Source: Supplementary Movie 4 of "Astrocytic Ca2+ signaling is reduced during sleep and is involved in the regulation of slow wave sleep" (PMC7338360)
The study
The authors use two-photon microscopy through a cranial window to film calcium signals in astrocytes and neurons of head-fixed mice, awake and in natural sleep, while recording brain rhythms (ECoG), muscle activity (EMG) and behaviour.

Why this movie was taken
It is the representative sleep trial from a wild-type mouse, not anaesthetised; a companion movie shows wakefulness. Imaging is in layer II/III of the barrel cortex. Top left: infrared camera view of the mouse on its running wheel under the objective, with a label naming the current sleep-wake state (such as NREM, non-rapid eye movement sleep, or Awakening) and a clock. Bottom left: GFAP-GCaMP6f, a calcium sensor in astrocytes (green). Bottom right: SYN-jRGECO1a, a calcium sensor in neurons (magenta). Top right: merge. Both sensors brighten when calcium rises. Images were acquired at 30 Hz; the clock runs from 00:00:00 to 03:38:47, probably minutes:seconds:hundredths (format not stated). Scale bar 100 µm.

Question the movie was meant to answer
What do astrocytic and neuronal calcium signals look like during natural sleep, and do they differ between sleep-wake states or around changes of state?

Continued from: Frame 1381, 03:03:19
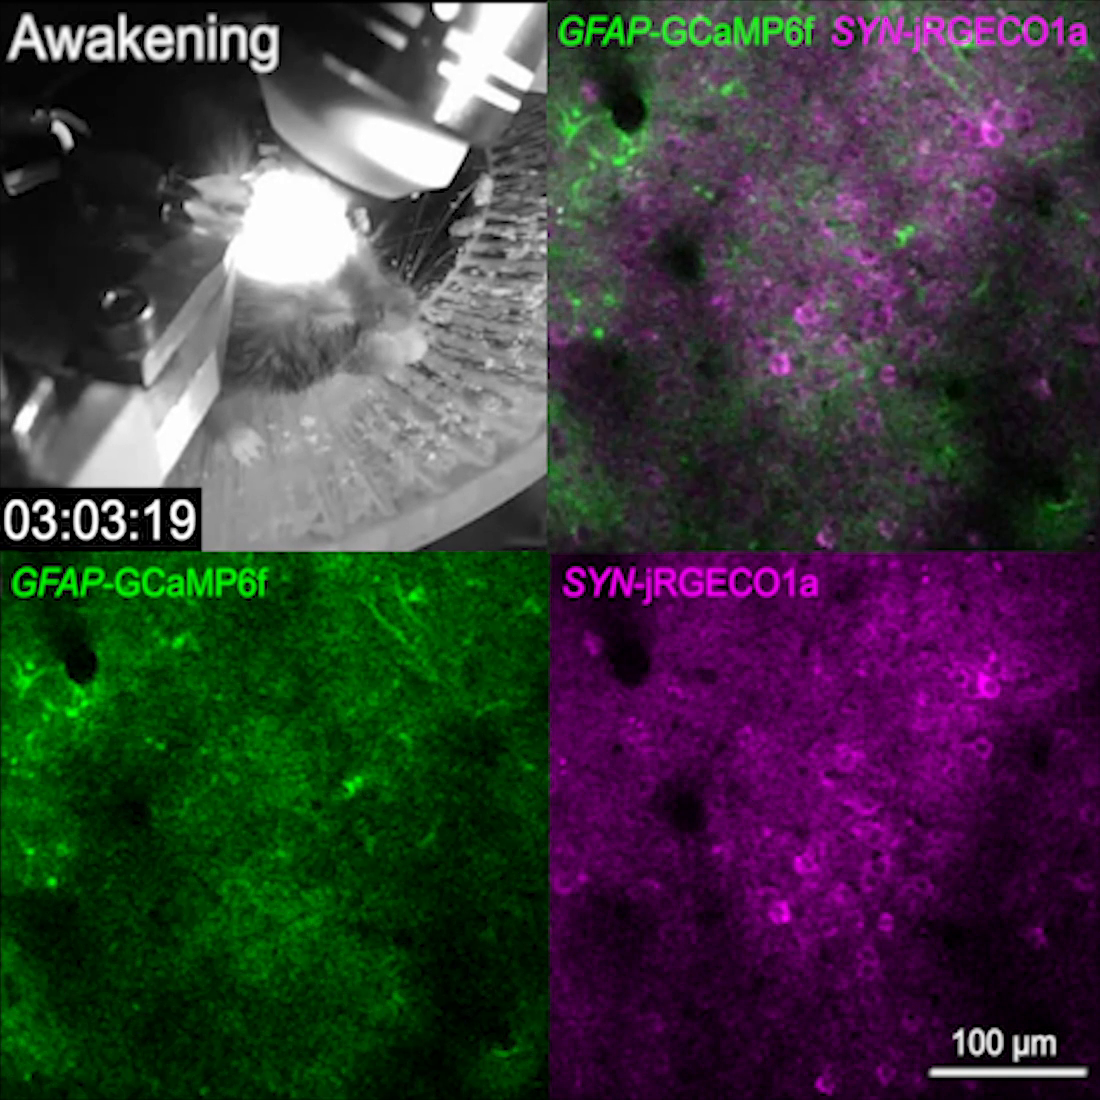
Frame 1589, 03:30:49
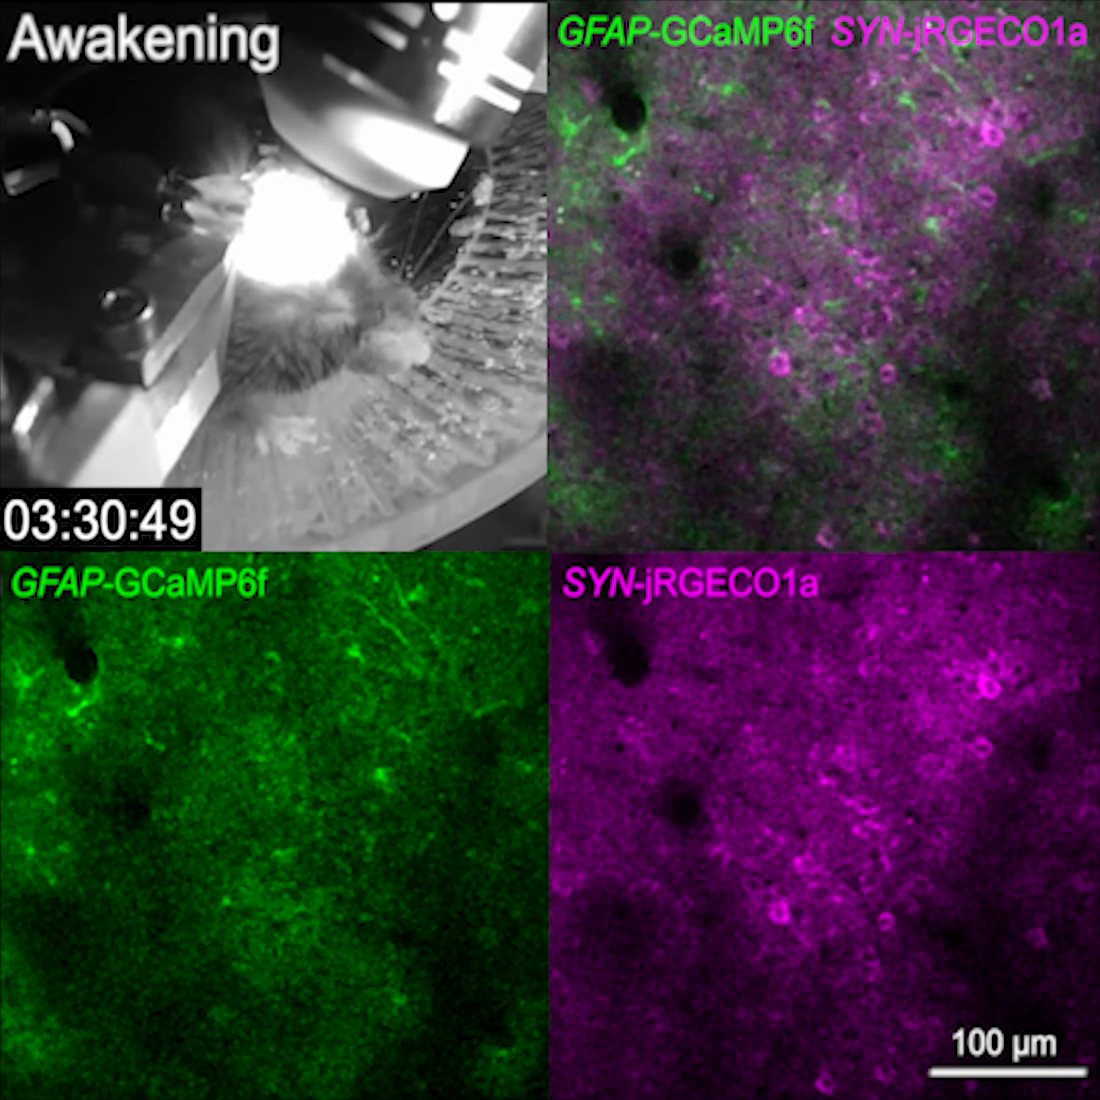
The astrocytes have settled from their arousal response into scattered local signalling, although the mouse stays labelled Awakening for another 27.5 seconds. Broad mesh signal remains at its sleep level, but the astrocytes are busier than before: brief hotspots resemble the microdomains of sleep and appear about twice as often. Local calcium in awake astrocytes is thus raised without a wave, perhaps through ongoing low noradrenaline or local synaptic drive. The central cluster left by the wave never returns to rest; it weakens by about 03:08, recovers by 03:13 and ends near 03:25, as a neighbouring segment 15–20 µm away takes over within about a second. A process segment some 20 µm long right of the first vessel flares at about 03:14, holds at three times rest and is gone by about 03:21. Such long signals suggest renewed local release rather than slow clearance.

The mouse repositions a paw repeatedly, dropping it from view by 03:17:16 and replacing it later, and moves its body and whiskers up to 03:30:49, yet no widespread astrocytic wave appears. In other work, astrocytic responses shrink when shocks are repeated (PMC6981284), perhaps because stores or receptors need recovery; these small movements may also release little noradrenaline.

Neurons vary individually, without a sustained population-wide rise.

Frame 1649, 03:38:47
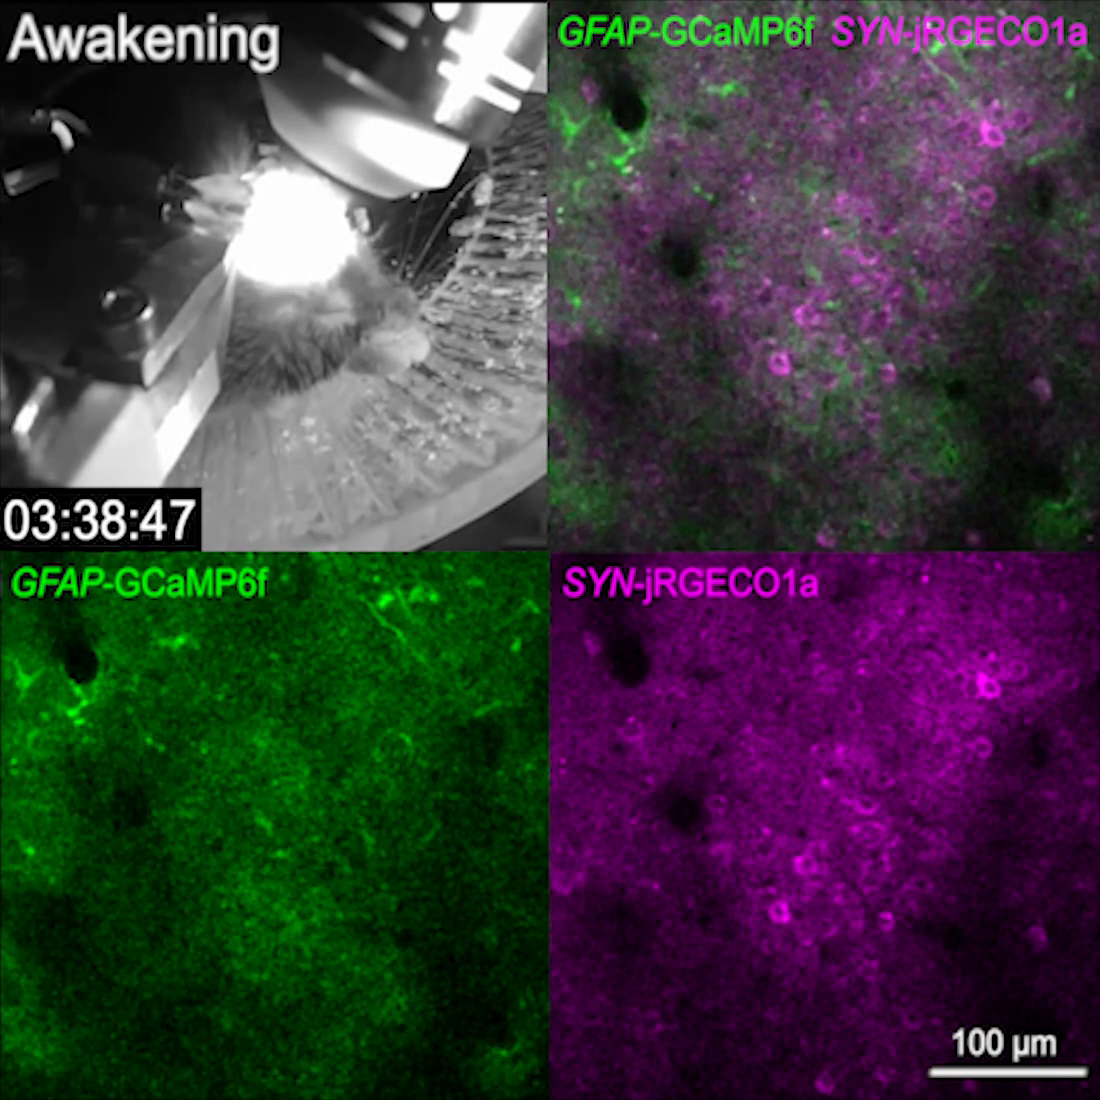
Astrocytes end the movie in local, microdomain-scale signalling, about 45 seconds after the arousal response spread and still under the Awakening label. A compact spot beside the long processes brightens to a peak at 03:32:24, fades through 03:34:48 and is nearly gone by 03:36:23. A second hotspot, lower in the mesh, disappears sooner, by about 03:33:36. Their separate timing suggests each process segment controls its own release and clearance. From about 03:37 clumps near the tops of the long processes brighten, at least two of them together. Neuronal rings hold their outlines until the last, noisier frames, so this is probably fresh local release. No soma or arbor fills.

The mouse is not fully still: its paw leaves the wheel surface again by 03:35:12. No field-wide rise follows.

Neurons brighten together briefly around 03:32, by under a tenth, without a lasting rise. In this single trial, NREM, IS and REM all carry astrocytic microdomains at similar rates, whereas waking recruits a field-wide rise that precedes limb movement and then subsides while the mouse remains labelled Awakening, leaving microdomains about twice as frequent as in sleep. That fits a transient arousal signal, probably noradrenaline, for the wave, with wakefulness itself sustaining only the local activity, though the transmitter was not measured.

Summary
Astrocytes in this mouse's barrel cortex signal only locally in sleep, then raise calcium together as it wakes. In NREM (from 00:00:00), IS (from about 01:00) and REM (by 01:40:25), the fine mesh stays dim while process segments about 10 to 20 µm long brighten, mostly for 2 to 5 seconds and sometimes up to 24 seconds. One weak rise shared across the field, about 12% and under 4 seconds long, comes and goes in NREM near 00:41:50. At waking a few sites light up from about 02:52:10, the label turns to Awakening by 02:53:45, and many clusters join at once. The mean signal reaches a plateau about 60% above REM by 02:55:20, with branches and vessel-contacting endfeet following the mesh and a probable soma visible by 02:58:32. It holds until about 02:59, falls by half within roughly a second and a half, and is back at its sleep level by 03:03:19. Limbs first move at 02:59:20 to 02:59:43, when the rise is already easing.

In other work in mouse barrel cortex, a large astrocytic wave at arousal is IP3-dependent and driven by the locus coeruleus and noradrenaline (PMC10110578). That would explain the shared onset, and pumps the decline, but neither was measured. Neurons show no surge at waking; their mean signal dips by about 12% and recovers in about two seconds.

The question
The movie answers partly. Astrocytic calcium is local in sleep and rises widely around waking (02:53:45 to 02:55:20). The wave is transient, so change of state matters more to it than being awake. Microdomains differ less sharply: NREM, IS and REM carry similar rates, and the awake half minute after the wave about twice as many. Neurons do not follow the astrocytic pattern. In the companion wakefulness movie, from another field, a larger astrocytic wave accompanies movement and brighter neurons, so the wave on waking differs in lacking both at its start. Whether astrocytes lead is open: the few sites that brighten before the label changes could be chance microdomains. One trial cannot establish generality.

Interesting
First, fine processes respond before thick branches, endfeet and the probable soma (02:53:45 to 02:55:20). The soma site lags the first central processes by about half a second, and the vessel contacts by about a second. Calcium may start near synapses and pass inward. Confidence is moderate: neuronal outlines stay still, but a small depth shift is possible. Fast volumetric imaging could test the order, and IP3R2-deficient mice the need for store release.

Second, movement does not predict the wave. Whisker and body twitches in REM (near 02:39) and later paw movements (03:17 to 03:35) bring none. Astrocytes may need arousal rather than movement, or be refractory after the wave. Confidence in the absence is high for this trial and in the cause low. Air puffs at varied intervals, with a noradrenaline sensor, would separate these.

Third, the endfoot crescent at the first vessel is still near twice its resting level at 03:00:07, when the field has lost half of its rise, then falls within two seconds. Endfeet may clear calcium later and influence vessel tone; that vessel's lumen narrows by about 4% at waking, too little to be sure of. Confidence is moderate for the delay and low for the vessel. A vascular dye with a calcium-independent astrocyte marker would test both.

